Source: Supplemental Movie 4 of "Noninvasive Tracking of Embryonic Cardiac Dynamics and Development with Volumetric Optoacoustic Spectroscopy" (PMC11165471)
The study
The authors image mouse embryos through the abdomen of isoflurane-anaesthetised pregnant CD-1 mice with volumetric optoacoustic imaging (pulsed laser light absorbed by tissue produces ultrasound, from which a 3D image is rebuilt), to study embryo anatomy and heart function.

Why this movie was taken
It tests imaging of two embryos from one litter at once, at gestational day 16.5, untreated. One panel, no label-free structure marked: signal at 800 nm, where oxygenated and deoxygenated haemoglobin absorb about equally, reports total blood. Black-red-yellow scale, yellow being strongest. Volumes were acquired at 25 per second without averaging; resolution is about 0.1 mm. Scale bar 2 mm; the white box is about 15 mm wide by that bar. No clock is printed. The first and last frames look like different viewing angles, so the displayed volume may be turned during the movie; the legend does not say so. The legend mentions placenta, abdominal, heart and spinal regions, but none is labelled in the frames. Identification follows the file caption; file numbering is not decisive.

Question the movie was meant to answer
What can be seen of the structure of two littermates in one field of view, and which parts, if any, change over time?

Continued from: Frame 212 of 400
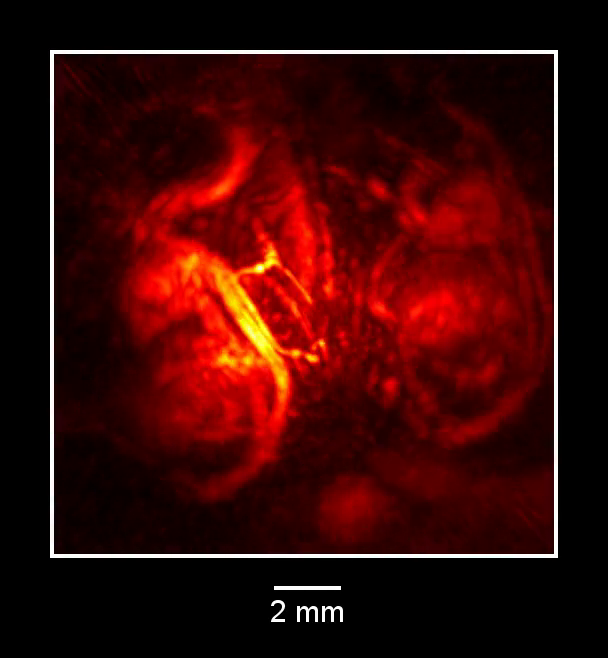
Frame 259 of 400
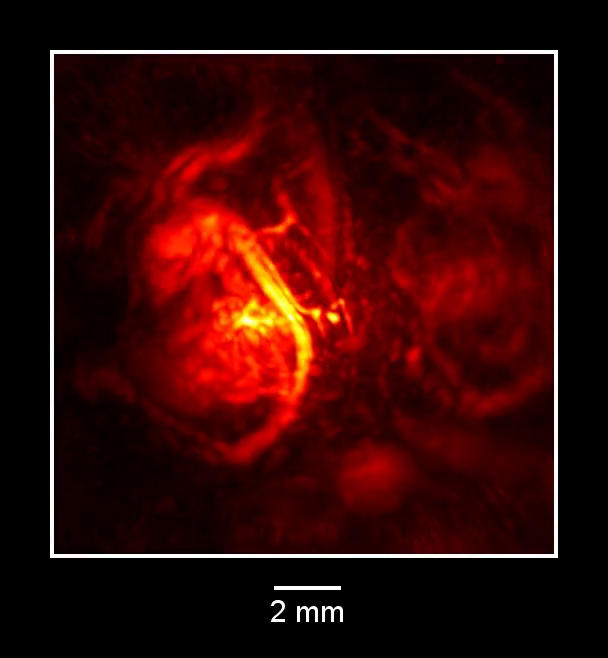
The first littermate, now best placed under the light, shows its probable heart beating clearly. Beside the upper end of the paired tract, two blood-rich lobes alternate: the lower is full around frames 217, 227, 237, 246 and 256, and the upper brightens in between. The cycle takes about 9.6 volumes, or 0.38 s if consecutive, near 156 beats per minute, while the tract and a granular cluster beside it do not alternate. The opposite littermate dims further, but its heart keeps a similar rhythm.

The mother's fifth breath peaks first: the fine vessels' branch point moves another 0.6 mm at frame 213, recoils about 1.1 mm by 220, then a few tenths of a millimetre more by about 243. As after earlier breaths, the kinked end recovers while the vessel beyond the branch point fades. Both littermates shift about 0.3 mm sideways between 251 and 259, close to the next expected breath, but the kinked end stays bright, so a breath is not yet evident.

The granular cluster brightens early and stays bright, as part of a fetal liver might. The tract and branch point keep nearly the same spacing, which supports a real connection. A heart beside the tract makes it more likely a main body trunk along the spine than an umbilical vessel.

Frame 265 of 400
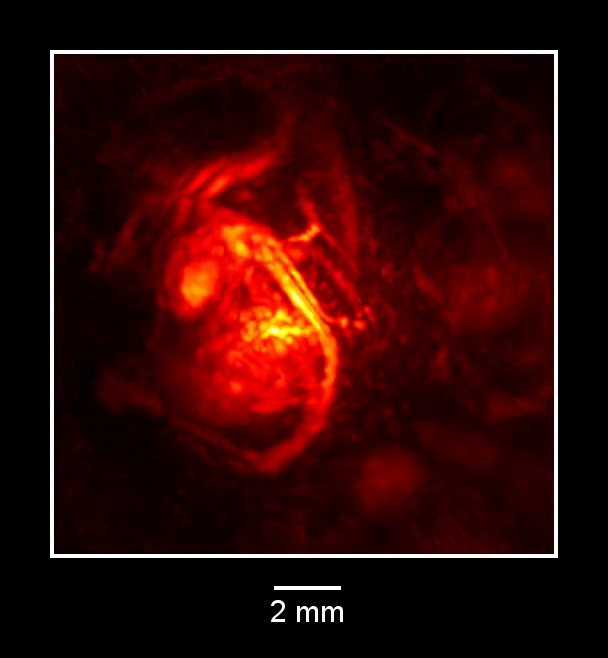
The mother takes her sixth breath while the first littermate's heart beats through it. The fine vessels' branch point moves about 0.3 mm, then 0.7 mm and 0.5 mm, and begins returning by frame 263. This puts both thrust and early release within 0.24 s if volumes are consecutive, about 50 volumes after the fifth breath. The kinked end fades and partly recovers, as before.

Beside the tract's upper end, the two blood-rich lobes, each about 1 mm across, exchange signal again. The upper lobe dominates through frame 262, both stand apart at 263, and by 265 the upper has faded while the lower is full. Recoil moves the whole littermate at the same moment, but this filling comes 9 volumes after the one near frame 256, on the beat of about 0.38 s, and the tract and granular cluster do not swap this way. An atrium emptying into a ventricle fits best, with the lower lobe, nearer the liver-like tissue, the more likely ventricle.

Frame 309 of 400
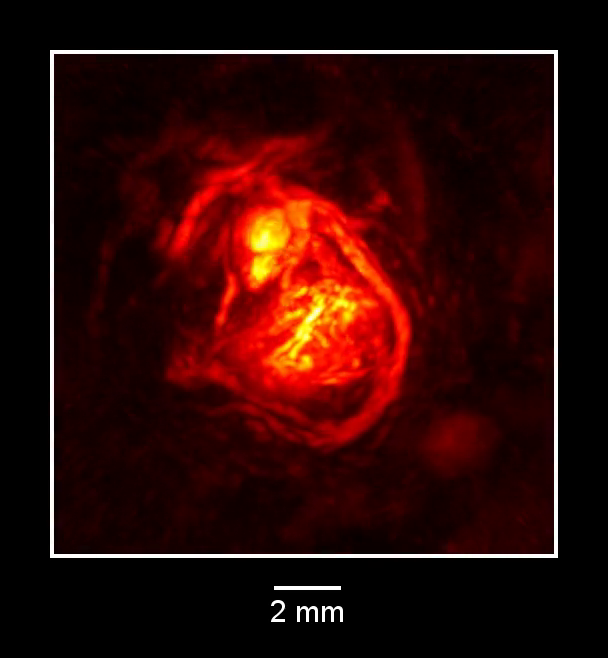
The first littermate's heart keeps beating after the mother's breath has released. Its lower lobe is full around frames 265, 275, 284, 293 and 303, with the upper lobe brightest in between, while the tract and granular cluster stay steady. At about 9.5 volumes per cycle, or 0.38 s if consecutive, this is near 158 beats per minute, the rate seen before the breath.

From frame 302 the whole littermate moves about 2.5 mm in seven volumes, without a break. It first slides at up to 11 mm per second, probably from the mother or probe, then changes direction at frames 306 to 308 in a thrust that peaks near 19 mm per second. This thrust falls about 46 volumes after the sixth breath and is probably the seventh, arriving on top of the slide. The tract and its fine branch can be followed through every volume, so this is the same littermate seen at a different depth.

The new position shows two bright heart compartments with a weaker third beside them and, across a darker gap, a large mass with branching vessels, as expected of liver with its veins. The fine intervening vessels and the opposite littermate largely fade, as lost sensitivity or altered depth would cause, not blood loss.

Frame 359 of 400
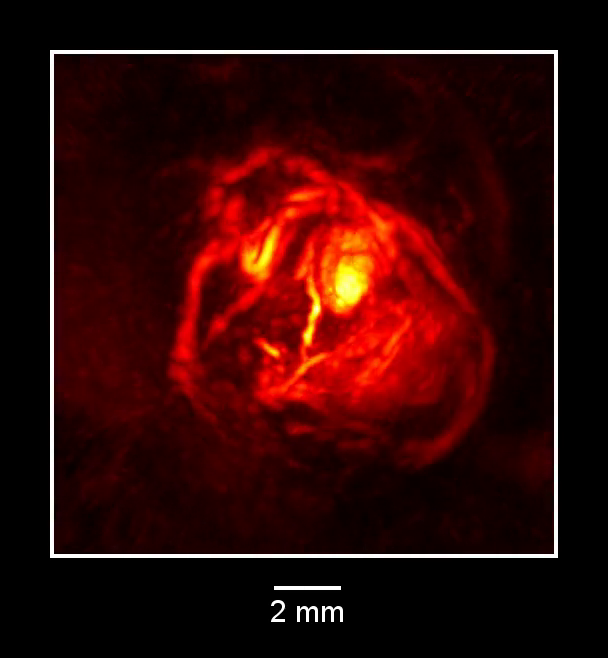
The first littermate stays in view, its heart beating, while the mother finishes one breath and takes another. The lower heart compartment fills around frames 312, 322, 331, 341 and 350 and the upper one brightens in between, at about 158 beats per minute if volumes are consecutive. The large mass, probably liver, keeps steadily bright branching vessels through this, so the exchange is local to the heart.

The body recoils about 1 mm by frame 316 as the seventh breath releases, then drifts slowly. From 352 it slides again, about 2.5 mm in seven volumes, with the largest steps at frames 357 and 358. That is 50 volumes after the seventh thrust, so an eighth breath probably adds to a movement of mother or probe. The tract is traceable at each step and keeps its place relative to the heart, so this is still the same littermate.

As the view shifts, the liver-like mass dims and a thin vessel, already faintly visible beside the heart, becomes clear for 2 to 3 mm. It runs from beside the heart to the mass's pointed corner, on the side away from the tract. In other embryos of this study the umbilical cord attaches at a similar corner, so a vessel of the ventral body wall or umbilical region is more likely than a caudal vena cava, which would lie deeper.

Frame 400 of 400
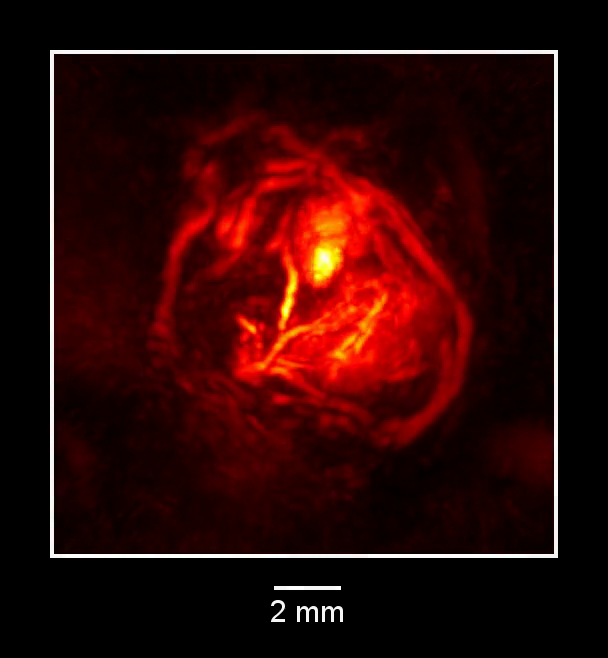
The first littermate's probable heart trades blood between two compartments, beat after beat. The lower compartment is full around frames 360, 369, 379, 388 and 397; as it shrinks, a broader upper one, divided from it by a dark band, fills, most clearly around 375, 384 and 393. The cycle takes about 9.4 volumes, or 0.37 s if consecutive, near 160 beats per minute. Atrial and ventricular filling in turn would look like this, with the lower compartment, next to the liver-like mass, the likely ventricle.

The body recoils about 0.9 mm by frame 362 as the breath releases. The whole slide then reaches about 2.6 mm by frame 382 and about 2 mm of it is recovered by 393, too far and slow for a breath alone and probably from the mother or probe. The liver-like mass brightens and the thin vessel fades, then both reverse, so this is a change of depth and light rather than blood transfer.

The thin vessel keeps meeting the corner where vessels enter the mass. An umbilical vein feeds the fetal liver directly (PMC11954436), so the vessel along the mass's margin could be that vein. The thin one could be a ventral wall or umbilical-region vessel, and a caudal vena cava is less likely.

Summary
Two day-16.5 littermates share the uterus, each circulating its own blood with its own beating heart, while the anaesthetised mother's breathing moves both. If volumes are consecutive, the movie lasts 16 s. Eight probable breaths peak near frames 4, 56, 110, 162, 213, 262, 308 and 358, about 2 s apart (roughly 30 per minute), slower than the 40–45 per minute used to define deep isoflurane anaesthesia in one mouse study (PMC10769950). In the early breaths, the fine vessels and the first littermate's tract move about 1 to 1.2 mm; the opposite littermate moves about 0.8 mm, core and bands together.

In both littermates, two adjacent heart regions fill alternately, beside steady liver-like tissue. The cycle lasts about 0.38 s: near 155 beats per minute in the opposite littermate (followed to about frame 300) and near 157 in the first (followed to frame 400, except when it leaves the field around 140–200). The siblings are not in step.

Slower slides of mother or probe brighten one littermate and fade the other, and each volume appears scaled to its own brightest point, so whole-body brightening does not mean more blood. The large shifts at 302–309 and 352–359 are continuous slides with a breath on top. They leave the first littermate in view, with heart, probable liver and connecting vessels inside its body wall.

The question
The movie answers it well for heart and liver-like tissue, less well for the rest. Frames 1, 56 and 212 show both littermates: the first has a paired vessel tract, probably a dorsal trunk along the spine, and the opposite has a blood-rich core and a heart within curved body-wall bands. The fine branch keeps a nearly constant distance from the first littermate's tract, so those vessels probably belong to that side. Frames 359–400 show internal anatomy best, but of the first littermate only. The repeated local change is the heartbeat, in both littermates, at nearly unchanged rates through maternal breaths. Most other change is shared movement or altered depth, light and display scaling. Placenta cannot be assigned securely, the spinal region only tentatively, and oxygenation cannot be read.

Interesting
1. Two neighbouring heart regions exchange blood signal in every beat, in both littermates, as atrium and ventricle would. The beat itself is well supported, and its rate lies between published values for days 14.5 and 17.5 (148 and 206 per minute, PMC3951091). Naming the chambers is moderately supported, because twisting could contribute. Check the phase of each region against Doppler ultrasound. The siblings' rates differ by about 2 per minute, so their relative timing drifts; simultaneous longer recordings would show whether littermates' heart rates change together under anaesthesia or cooling.

2. A thin vessel runs from beside the heart to the corner of the liver-like mass where other vessels enter (clearest at 359–400). It lies opposite the dorsal tract, and the matching corner carries the umbilical cord in the study's other embryos, so a ventral-wall or umbilical-region vessel is likelier than the caudal vena cava. Confidence is low to moderate, because overlap in depth could mimic the junction. Inspect the 3D volume, measure flow direction by Doppler, and compare with contrast micro-CT of the same embryo.

3. Each maternal breath displaces the two littermates unequally and reversibly changes vessel signal, yet the heartbeat keeps its timing. Breathing might still briefly deform vessels and alter flow. The displacement is well supported; a flow effect is speculative. Ventilate the mother, pause breathing briefly, and compare vessel width and Doppler flow.

